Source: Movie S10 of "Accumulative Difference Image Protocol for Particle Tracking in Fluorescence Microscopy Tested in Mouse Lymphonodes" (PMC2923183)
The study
The authors write a particle tracking program for noisy fluorescence images that assumes little about target shape or type of motion. They test it on solid lipid nanoparticles in cultured cells and on lymphocytes in mouse lymph nodes.

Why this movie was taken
It is a nanoparticle test case. Human lung epithelial cells (the methods name A30 cells) take up solid lipid nanoparticles carrying a coumarin dye. Grey levels show coumarin fluorescence (brighter is more signal); the authors think the bright spots are probably endosomes holding many nanoparticles, and diffuse signal may be released dye. Single panel. The coloured marks are not fluorescence: they are the computed path of one spot (target 11), drawn whole on every frame, with jet colours from blue (early) to red (late) for when each pixel was occupied. Every second frame of a 440-frame recording is shown; at the stated 0.85 s per frame, that is about 1.7 s between movie frames. No scale bar; the field is probably about 22 µm wide, as in the matching figure, but this is unsure.

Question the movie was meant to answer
How do the bright spots behave over time, and how well does the computed path match one of them?

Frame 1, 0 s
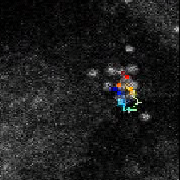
Human lung epithelial cells have taken up solid lipid nanoparticles, and the coumarin they carry now marks the compartments holding them. Cells generally internalise such particles by endocytosis. The vesicles then move through crowded cytoplasm, jiggling while confined or tethered and making directed runs when dynein or kinesin pulls them along microtubules; they can also meet, fuse and mature towards lysosomes. No membrane, cytoskeleton or organelle marker is present here, so "endosome" is an inference.

At the start, about ten bright bodies sit in a loose group, some partly under the drawn path, and two isolated bodies flank it. If the field is about 22 µm wide, each is around 1 µm across, which fits an endosome packed with many particles better than a single nanoparticle. Weak, patchy coumarin signal fills much of the surrounding area and may be dye already released into cytoplasm or membranes, though out-of-focus vesicles could contribute. A wider view of the same recording puts the nearest clear nucleus well outside this field, so the darker zones are probably thin cytoplasm or gaps between cells.

The recording, about six minutes long, asks whether these bodies wander, stay confined or are transported. Target 11 is probably the body at the early end of the drawn path. That path predicts a looping excursion of a few micrometres that returns among its neighbours, but no motion has yet been seen.

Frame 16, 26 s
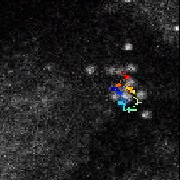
The inner bodies are rearranging while those around them stay nearly in place, so the cytoplasm is not simply drifting as a whole. Target 11, the dim body at the early end of the path, shifts about 0.8 µm toward the group's interior by 21 s on the assumed scale, partly beneath the drawn marks. A brighter neighbour that emerges lower on the group's edge has moved about 0.7 µm from inside the group and is a different vesicle. Another body across the group moves outward about 1.5 µm, mostly after 8 s. The isolated bodies and most of the upper row shift 0.3 µm or less, as expected if tethered or hemmed in.

The outward body averages below 0.1 µm/s, slow beside the roughly 1 µm/s runs of motor-driven endosomes in other cells. Intermittent pulling, opposing motors or a locally shifting cytoskeleton could explain this; diffusion within crowded cytoplasm is also possible.

Target 11's displacement agrees with the early part of its path. The bodies crowd together but keep separate peaks, so contact here shows no fusion.

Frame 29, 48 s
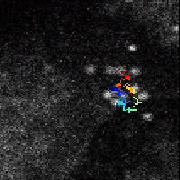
The grouped bodies keep rearranging by small, unequal steps while none leaves the group, as expected for vesicles held in a soft, crowded cytoplasm. The isolated body above the group holds still until about 30 s, then steps about 0.6 µm within a few seconds, stays there and slips slightly back. Two bodies below it creep the same way by roughly 0.4 and 0.9 µm, while the outermost member of the upper row barely moves. This pattern suggests a local pull or flow in the shared cytoskeleton, not a shift of the whole cell, though separate motors could also explain it.

Inside the group, two touching bodies become rearranged. One moves outward about 0.9 µm, mostly after 32 s. Its former inner neighbour then crosses about 1.5 µm beneath the drawn path, mostly after 42 s, and comes to rest beside it by 48 s. Both remain distinct, so contact did not lead to fusion. Target 11 meanwhile moves only about 0.4 µm and stays near the early path, so neighbours on the same stretch of cytoplasm can run while it stays confined.

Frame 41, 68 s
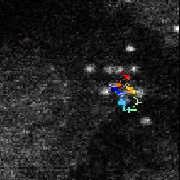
The inner bodies keep making short, brief moves while the upper row barely shifts, so the vesicles seem to be pulled or released locally. The two bodies side by side at the inner edge at 48 s step the same way, almost together. The lower moves about 1 µm between 48 and 52 s, at roughly 0.3 µm/s on the assumed scale, and the upper slides ahead by a similar distance by 55 s. A brief pull on a shared track or support would suit this, as would one vesicle displacing the other; afterwards the pair drifts only about 0.5 µm.

Across the group, the outer body creeps inward about 0.5 µm, and its inner neighbour moves inward about 0.6 µm, passing under the drawn path without merging. The isolated body below moves about 0.5 µm away, mostly after 58 s, widening the gap between them by nearly 1 µm. These opposed moves argue against whole-cell drift and suggest separate tethers or motors.

Target 11 creeps about 0.5 µm along its path during this time, slowly enough for weak pulling or confined diffusion.

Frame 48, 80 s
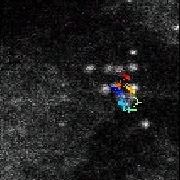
The vesicles are still being moved singly, in short steps. The outer body that crept inward before holds its place until about 76 s, then moves roughly 1 µm inward and up within about 3 s. At near 0.3 µm/s on the assumed scale, that fits a brief motor pull or the release of a strained tether, though one short step cannot exclude diffusion. The body across the group shifts about 0.3 µm upward at the same time, so a shared cytoskeletal movement may contribute.

The isolated upper body slips slightly outward until 71 s, then travels about 0.8 µm back toward the group. Meanwhile the lower isolated body creeps another 0.4 µm away, again arguing against whole-cell drift. The upper row stays nearly fixed, as if better anchored.

Three vesicles converge near the lower end of the early path. The coumarin signal that becomes clearer there from about 75 s is a neighbour moving ahead of target 11; target 11 follows just behind, travelling about 0.6 µm along its path, and a third body moves about 0.8 µm toward them from across the group. They touch but remain distinct, so crowding alone explains the brighter patch.

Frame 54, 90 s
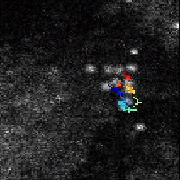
The vesicles keep stepping one at a time while remaining loosely held together. The body beside the later part of the path moves about 0.9 µm inward and up, mostly by 85 s, and its inner neighbour then follows by about 0.8 µm. At near 0.3 µm/s on the assumed scale, the first step again fits a brief motor pull or a released tether. The lower isolated body waits until about 85 s, then slides roughly 0.7 µm sideways beneath the group. The different timing suggests separate pulls, whereas the upper row barely shifts. The isolated upper body jitters by about 0.3 µm with no net gain, as expected for a confined vesicle.

Near the early end of the path, a coumarin-filled body becomes clearer above its outer neighbour at about 90 s because it has moved about 0.6 µm away from it. These are the two bodies that stepped together at 48-55 s, so their long contact did not join them.

Target 11 moves about 0.7 µm across the lower end of the early path after 85 s, while the vesicle ahead of it shifts 0.4 µm and still overlaps the marks. Both lie in this zone, so place alone does not identify target 11 here.

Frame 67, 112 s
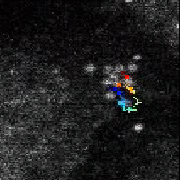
A vesicle makes the clearest transport-like move so far. It emerges beside the lower end of the early path by about 94 s, curves outward and back alongside the group, then halts by 109 s. On the assumed scale, it ends about 2 µm away, moving mostly at 0.2-0.25 µm/s between 97 and 105 s. Persistent movement followed by arrest suggests motor pulling along a curved microtubule, or repeated short pulls, rather than simple jiggling. In the same seconds another inner body crosses the group beneath the drawn path, about 1.6 µm in all and near 0.2 µm/s between 94 and 101 s. It leaves the neighbour it had been touching, which stays put, so again only single vesicles are moved.

The vesicle left behind at the early path is target 11, which jitters within about 0.5 µm and is now clearly separate from the one that departed.

The two outer neighbours stay separate: the inner one shifts about 0.5 µm toward the upper row by 97 s, the outer one follows by about 0.4 µm mainly after 109 s. The isolated upper body steps 0.6-0.8 µm toward the group between 97 and 102 s. The upper row and lower isolated body stay nearly fixed, so control remains local.

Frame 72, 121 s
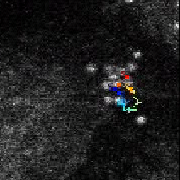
The vesicles are again moved individually, in short starts and stops. The lower isolated body moves about 1 µm toward the group between 112 and 118 s, then stops. Near 0.2 µm/s on the assumed scale, this fits a brief motor pull. The isolated upper body swings about 0.9 µm sideways by 116 s, returns by 121 s and ends slightly farther from the group, as expected for a vesicle on a slack tether or under competing pulls.

The outer body that had followed its neighbour creeps back about 0.3 µm, while that neighbour stays. Their gap reopens, so contact had not joined them. The vesicle that halted by 109 s reverses about 0.5 µm after 117 s, perhaps through a motor switch or tether recoil.

Target 11 shifts about 0.7 µm across the early path toward this vesicle, its coumarin signal emerging on the path's outer edge by 121 s. The two remain separate, and target 11 stays within the compact patch of its path, as expected for a vesicle wandering inside a local cage. The upper row stays nearly fixed.

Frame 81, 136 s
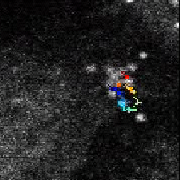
The vesicle that reversed after 117 s now moves about 0.9 µm inward alongside the group, narrowing its gap to the outer body by about 0.4 µm on the assumed scale. It makes most of this move between 126 and 133 s, averaging only 0.06 µm/s over the interval. That is much slower than its earlier curved run, so weak or opposed motor pulling, cytoskeletal drift or confined diffusion could each explain it.

Target 11 stays behind at the compact part of the early path. It wanders by about 0.3 µm until about 133 s, then slips roughly 0.5 µm toward the patch's lower edge, which may be the start of its escape from this confined zone. The widening gap between the two confirms that separate bodies had overlapped there.

The isolated upper body ends about 0.5 µm farther out, stepping mostly after 133 s, while the lower one creeps about 0.4 µm toward the group. The two outer neighbours blur into the upper row's signal, the outermost having crept inward about 0.3 µm. They have separated after contact before, so crowding or focus is likelier than fusion.

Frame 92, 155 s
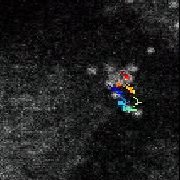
Target 11 is leaving its small confined zone. Its coumarin signal passes the lower edge of the compact patch by about 143 s, then reaches the start of the path's lower arm by 151-155 s. That is roughly 0.7 µm, at about 0.04 µm/s on the assumed scale, in the order the path predicts and as a body separate from its neighbours, though the drawn marks still partly cover it. Such slow creep could be weak or opposed motor pulling, or escape from a local cage.

The isolated lower body creeps about 0.5 µm toward it, mostly after 146 s. They end close together, but proximity alone does not show docking.

The isolated upper body behaves differently: it slips slightly groupward until 148 s, jumps sideways, then turns outward, covering about 1 µm in roughly 5 s on the assumed scale. This fits a brief motor run or a slackened tether, though the turn argues against one straight track. The upper row barely moves, and the vesicle beside the early path shifts only about 0.5 µm, so control remains local.

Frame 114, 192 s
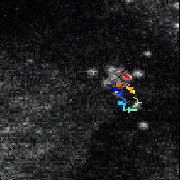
Target 11 and the lower isolated body now part, so their closeness at 155 s was not stable docking. They stay side by side until about 173 s. The isolated body then moves away about 1.6 µm by 190 s on the assumed scale, nearly straight: slowly at first, at about 0.15 µm/s between 178 and 187 s, then stopping. That persistence suits motor pulling, though a relaxing tether or cytoskeletal drift could do the same.

Target 11 creeps along the lower arm by only about 0.5 µm up to 178 s, steps about 0.4 µm around 180-182 s, pauses, and starts to round the bend of the path only after 190 s. With its neighbour gone, this is the clearest agreement yet between vesicle and path, and the short step between pauses suggests escape from a local cage or brief motor engagement.

One upper-row body, seemingly anchored earlier, creeps about 0.9 µm outward, mostly after 173 s, so its confinement was not permanent. The isolated upper body swings sideways by about 0.5 µm, with reversals, and ends about 0.3 µm from where it began, as expected for loose tethering.

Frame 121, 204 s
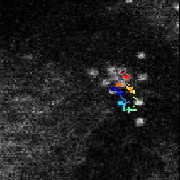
Target 11 rounds the bend of its path and then pauses. It shifts about 0.4 µm by 195 s, waits a few seconds, and makes a second step of similar size onto the outer turn by about 201 s, where it stays to the end of the interval. The path's timing there matches this stage of the recording. With no close neighbour, this is good support for the computed path, and the stop after two short steps suggests a new local cage or tether.

The lower isolated body reverses. It holds still until about 200 s, then moves about 0.7 µm back toward target 11, near 0.2 µm/s on the assumed scale. That weakens my relaxing-tether or steady-drift explanation for its retreat and favours opposing motors or a shifting cytoskeletal attachment, though confined diffusion remains possible.

The upper-row body nearest the isolated upper body moves about 0.7 µm outward, mostly before 200 s, then stops. The isolated upper body shifts about 0.7 µm in small separate steps. These different timings again point to local control.

The vesicle beside the early path, now well away from target 11, creeps about 0.5 µm toward the group, so overlap of two bodies in that zone was real.

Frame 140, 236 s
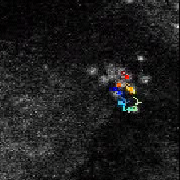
Target 11 has left its pause and is moving back toward the group. It stays at the outer turn of the path until about 209 s, then travels roughly 1.6 µm by 221 s, at about 0.13 µm/s on the assumed scale, and stops at the path's next compact patch. Place, order and timing all match the computed path, though the marks now partly cover the spot. A second pause-run-pause cycle suits intermittent motor engagement or escape from successive local cages.

The lower isolated body wobbles in place until 226 s, then covers about 1.4 µm by 231 s, near 0.3 µm/s, and slows beside the lower arm where target 11 lingered earlier. Heading groupward along a similar course, it may share a microtubule track with target 11, but its later start suggests separate control. Its return further supports reversible pulling.

The vesicle beside the early path creeps inward about 0.5 µm, and the upper-row body nearest the isolated upper body drifts outward by a similar amount, so groupward motion is not general.

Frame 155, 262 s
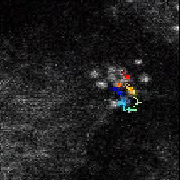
Two vesicles now pass through the compact early zone while target 11 rests elsewhere. The lower isolated body leaves the lower arm, moving about 0.8 µm inward by 241 s on the assumed scale, then continues beneath the drawn path and emerges on the outer edge by 258 s, having crossed about 2.5 µm. It partly retraces target 11's earlier route in reverse, as a shared bidirectional track would allow. The vesicle beside the early path moves the other way, about 1.3 µm into the zone under the marks, starting as the newcomer arrives. The two come within about 1 µm for several seconds yet keep two peaks, so they touch or pass without fusing. Opposed movement at the same moment argues against one common flow.

Target 11 stays at the path's later compact patch, drifting about 0.4 µm, and the path's timing suits this, consistent with being caged or tethered there.

On the flank away from the isolated upper body, two vesicles shift the same way by 0.3-0.6 µm, suggesting some shared cytoskeletal movement. The upper isolated body mostly waits, then steps slightly groupward after 258 s.

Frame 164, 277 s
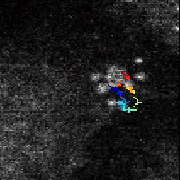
Target 11 leaves its pause and moves inward again. It stays at the path's later compact patch until about 266 s, shifts slightly, then steps along the drawn path mainly between 272 and 277 s, reaching its upper end. That is roughly 1 µm on the assumed scale. Place, direction and timing fit, so this looks like a third pause-then-run cycle, as expected if a motor engages briefly or the vesicle escapes a local cage.

Two bodies inside the group creep about 0.6-0.8 µm the other way, toward the flank. One comes to lie beside the flank body, so a second coumarin-filled body appears there by moving in rather than by fission; the flank body itself slips outward and down after 274 s. The upper-row body nearest the isolated upper body reverses its earlier outward drift, creeping about 0.6 µm inward at a steady 0.04 µm/s; weak pulling or cytoskeletal drift would suit. The isolated upper body dips about 0.5 µm groupward by 265 s and is back by about 272 s, again like loose tethering.

The former lower isolated body, now parked beside the early path, hardly moves, so it is probably tethered or caged there. The vesicle it passed moves on about 0.7 µm toward the lower arm.

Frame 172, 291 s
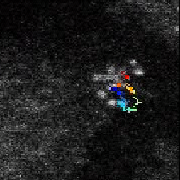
Target 11 makes one more inward step and then pauses again. It leaves the upper end of the return arm, passes between the arm and the path's next patch by 282 s, and settles beside that patch, about 0.9 µm away on the assumed scale. Order and timing fit the path. An inner neighbour moves about 0.6 µm in a similar direction, so local cytoskeletal movement may contribute as well as a motor, and crowding still blurs both outlines.

The isolated upper body steps about 0.9 µm sideways between 279 and 284 s, then slips slightly back. Its nearest upper-row neighbour begins rising in the same interval, gaining about 0.5 µm and bringing them closer. The shared onset suggests a local cytoskeletal pull, though their different directions leave separate motors possible.

The flank body continues its slip, creeping 0.7-0.9 µm toward the vesicle parked beside the early path at a steady 0.06 µm/s, as weak pulling or cytoskeletal drift would allow. The parked vesicle stays fixed, so it is probably still tethered or caged. The gap that opens behind the flank body confirms that the body it lay beside is a distinct vesicle.

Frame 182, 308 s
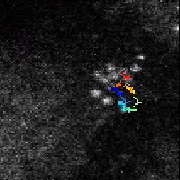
The vesicles that seemed anchored now come loose one by one. The isolated upper body dips against its upper-row neighbour until 299 s, then jumps about 1.1 µm outward by 303 s and gains another 0.5 µm by 308 s, on the assumed scale. At first near 0.3 µm/s, this suits a brief motor run or recoil from a tether. The neighbour creeps the other way by about 0.6 µm, against a common pull, though they could have swapped identities while touching.

The flank body comes close to the vesicle parked beside the early path at 294 s, then reverses about 0.8 µm outward. That vesicle holds until about 303 s before shifting 0.6-0.7 µm the same way, so its anchoring was temporary.

The upper row resolves into separate bodies, so its earlier blur was crowding or focus, not fusion.

Target 11 rests beside its patch until about 301 s, then leaves in roughly the opposite direction and covers about 0.8 µm by 308 s, near 0.15 µm/s, along the next stretch of path. A reversal after a pause fits a motor switch or a change of tether. The signal below the early path at 296-299 s belongs to another inner body, which dips there and returns.

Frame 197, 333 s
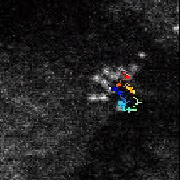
The two flank vesicles are drawn together into a row, probably by a shared cytoskeletal element or by tethering to each other. The flank body holds until about 316 s, then moves roughly 0.6 µm below the group by 325 s on the assumed scale, while the former lower isolated body, parked until recently beside the early path, creeps outward by a similar distance. Their centres close from about 1.5 to 1.25 µm, and coumarin signal bridges them from 325 s. Their joint outline thins to a streak in some frames and fills out again in others, while two peaks persist, so blur or movement during image acquisition is a likelier cause than fusion; docking or a connecting tubule remains possible.

The isolated upper body gains only about 0.1 µm, so its run has ended. Upper-row bodies shift by up to 0.6 µm yet stay together.

Target 11 completes its step by about 309 s and then pauses, keeping within about 0.3 µm of the patch its path predicts. Another coumarin-filled body edges out from the lower arm, well away from that patch: it is the vesicle that used to lie beside the early path, now resting on target 11's old route.

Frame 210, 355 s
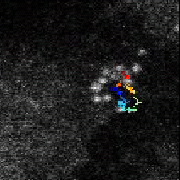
One inner vesicle now makes a long run through the group. The body resting at the early end of the path leaves it at about 339 s, passes beneath its neighbours at up to roughly 0.25 µm/s on the assumed scale, waits from about 345 to 350 s, and goes on to lie below target 11's late patch by 355 s, about 2.3 µm in all. Two nearly aligned bursts with a pause between suit motor pulling along one track, and its neighbours do not follow it. It, not target 11, makes the signal that emerges below the late patch. Target 11 itself creeps about 0.4 µm where the path predicts.

The two flank vesicles are still separate and seem loosely coupled. Coumarin again resolves into two peaks that stay about 1.2-1.3 µm apart while the pair tilts one way by 343 s and the other by 348-352 s. A shared cytoskeletal support or a tether would allow rocking at fixed spacing.

The outer vesicle of the row above creeps about 1.1 µm toward them after 337 s, near 0.07 µm/s, while its inner neighbour barely moves.

The isolated upper body drops about 0.8 µm against its stationary neighbour between 343 and 349 s, then returns outward by 355 s, so this contact was not stable docking.

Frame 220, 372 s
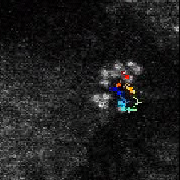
Three vesicles are gathered toward their neighbours by short pulls, and strong moves share one brief interval. Between about 364 and 368 s, the isolated upper body moves roughly 0.8 µm groupward on the assumed scale, and the outer vesicle of the row above the flank pair moves about 0.9 µm toward that pair, both near 0.2-0.3 µm/s. The pair's outer member swings inward about 0.6 µm at the same time. The similar direction of the first two suggests a shared cytoskeletal pull, but vesicles between them barely move, so separate motor runs that happen to coincide are also possible.

The flank pair pivots while its spacing stays near 1.1 µm, supporting loose coupling. The newcomer fills the vacated outer place, forming a three-vesicle cluster with separate peaks, so fusion is not evident.

The isolated body steps again by 372 s, about 1.8 µm in all since 355 s, and now touches its stationary neighbour, though earlier contacts did not last. Target 11 moves only about 0.3 µm and rests at the end of its path, so it finishes tethered or caged among the upper bodies. The body that ran beneath it stays just below, as a separate vesicle.

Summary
Lung epithelial cells hold the coumarin-loaded nanoparticles in about twelve discrete bodies here, probably endosomes. Each mostly waits, jitters or creeps below 0.1 µm/s, then steps or runs 0.5-2.5 µm at about 0.1-0.3 µm/s (scale assumed). Bronchial cell endosomes likewise spend about 82% of transport time pausing, and motors seem to stay engaged then (PMC12937800). Steps of neighbours are only weakly correlated (about 0.1-0.15), arguing against whole-cell drift. Motor pulling, slackening tethers and escape from local cages are all plausible, but no cytoskeleton is labelled.

One body made a curved run at 97-105 s while another crossed the group. Target 11 left its confined zone after 133 s, crept along the lower arm, rounded the outer turn by 201 s, returned at 207-221 s, stepped inward at 272-282 s, reversed after 301 s and ended among the upper bodies. The lower isolated body crossed the early zone at 236-258 s and became half of a flank pair that rocked at nearly constant spacing. An inner body ran 2.3 µm at 339-357 s. The twelve bodies stayed countable to the end, so fusion was never shown.

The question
The bright spots show intermittent, individually timed motion: confinement and creeping broken by short runs, reversals and passing contacts. The frames from 90-112, 192-236 and 333-357 s show this clearly.

The computed path follows one spot. Filling in the marks, and using the companion movie that draws half the path at a time, gives one continuous body whose track lies a median 0.18 µm from the path at matching times. In every section with readable path timing, the next-best body lies at least 0.65 µm away. All twelve tracks also fit peaks in the unmarked wide-field movie. By eye the agreement is clearest at 192-221 s, when target 11 stands alone. Independent manual tracks would still be needed to exclude brief swaps.

Distances remain uncertain. The same vesicles are round in the wide-field movie but stretched here by about a quarter along one axis, and that movie's stated width implies a scale roughly twice or more as large. A nucleus there would then be 34-40 µm wide, so the smaller scale used here is likelier.

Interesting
1. Vesicles in one small area seem to move in different ways. Over 3-27 s, most inner bodies spread faster than diffusion (exponent about 1.25-1.5), whereas two upper-row bodies stay near 0.9 and within about 1 µm. Active transport beside anchored vesicles would explain this. Confidence is moderate for the difference and low for motors. Test with tubulin labelling, plus nocodazole or dynein inhibition.

2. Two flank vesicles pivoted while staying about 1.1-1.3 µm apart (343-372 s), and a third joined them. Filamentous tethers between late endocytic organelles are seen in HeLa cells after SNARE loss (PMC8186482); a shared cytoskeletal support could also couple them. Confidence is moderate for coupling and low for mechanism. Test with fast three-dimensional imaging and a membrane dye, bleaching one vesicle to look for exchange, then correlative electron microscopy.

3. The lower isolated body partly retraced target 11's route in reverse (236-258 s), while the vesicle there moved the other way onto target 11's old path. A shared bidirectional microtubule is possible. Confidence is moderate for the routes and low for the cause. Test by imaging labelled microtubules with separately photoactivated vesicles.

4. The full extent fell from about 8 to 6 µm only because the isolated bodies came in; the other ten widened slightly (5.3 to 6.0 µm). The group lies at a dark cell margin some 20-30 µm from the nearest clear nucleus, so perinuclear gathering is not supported. Which cell holds it, or whether all bodies are inside one, is unsure. Test with membrane and nuclear labels.

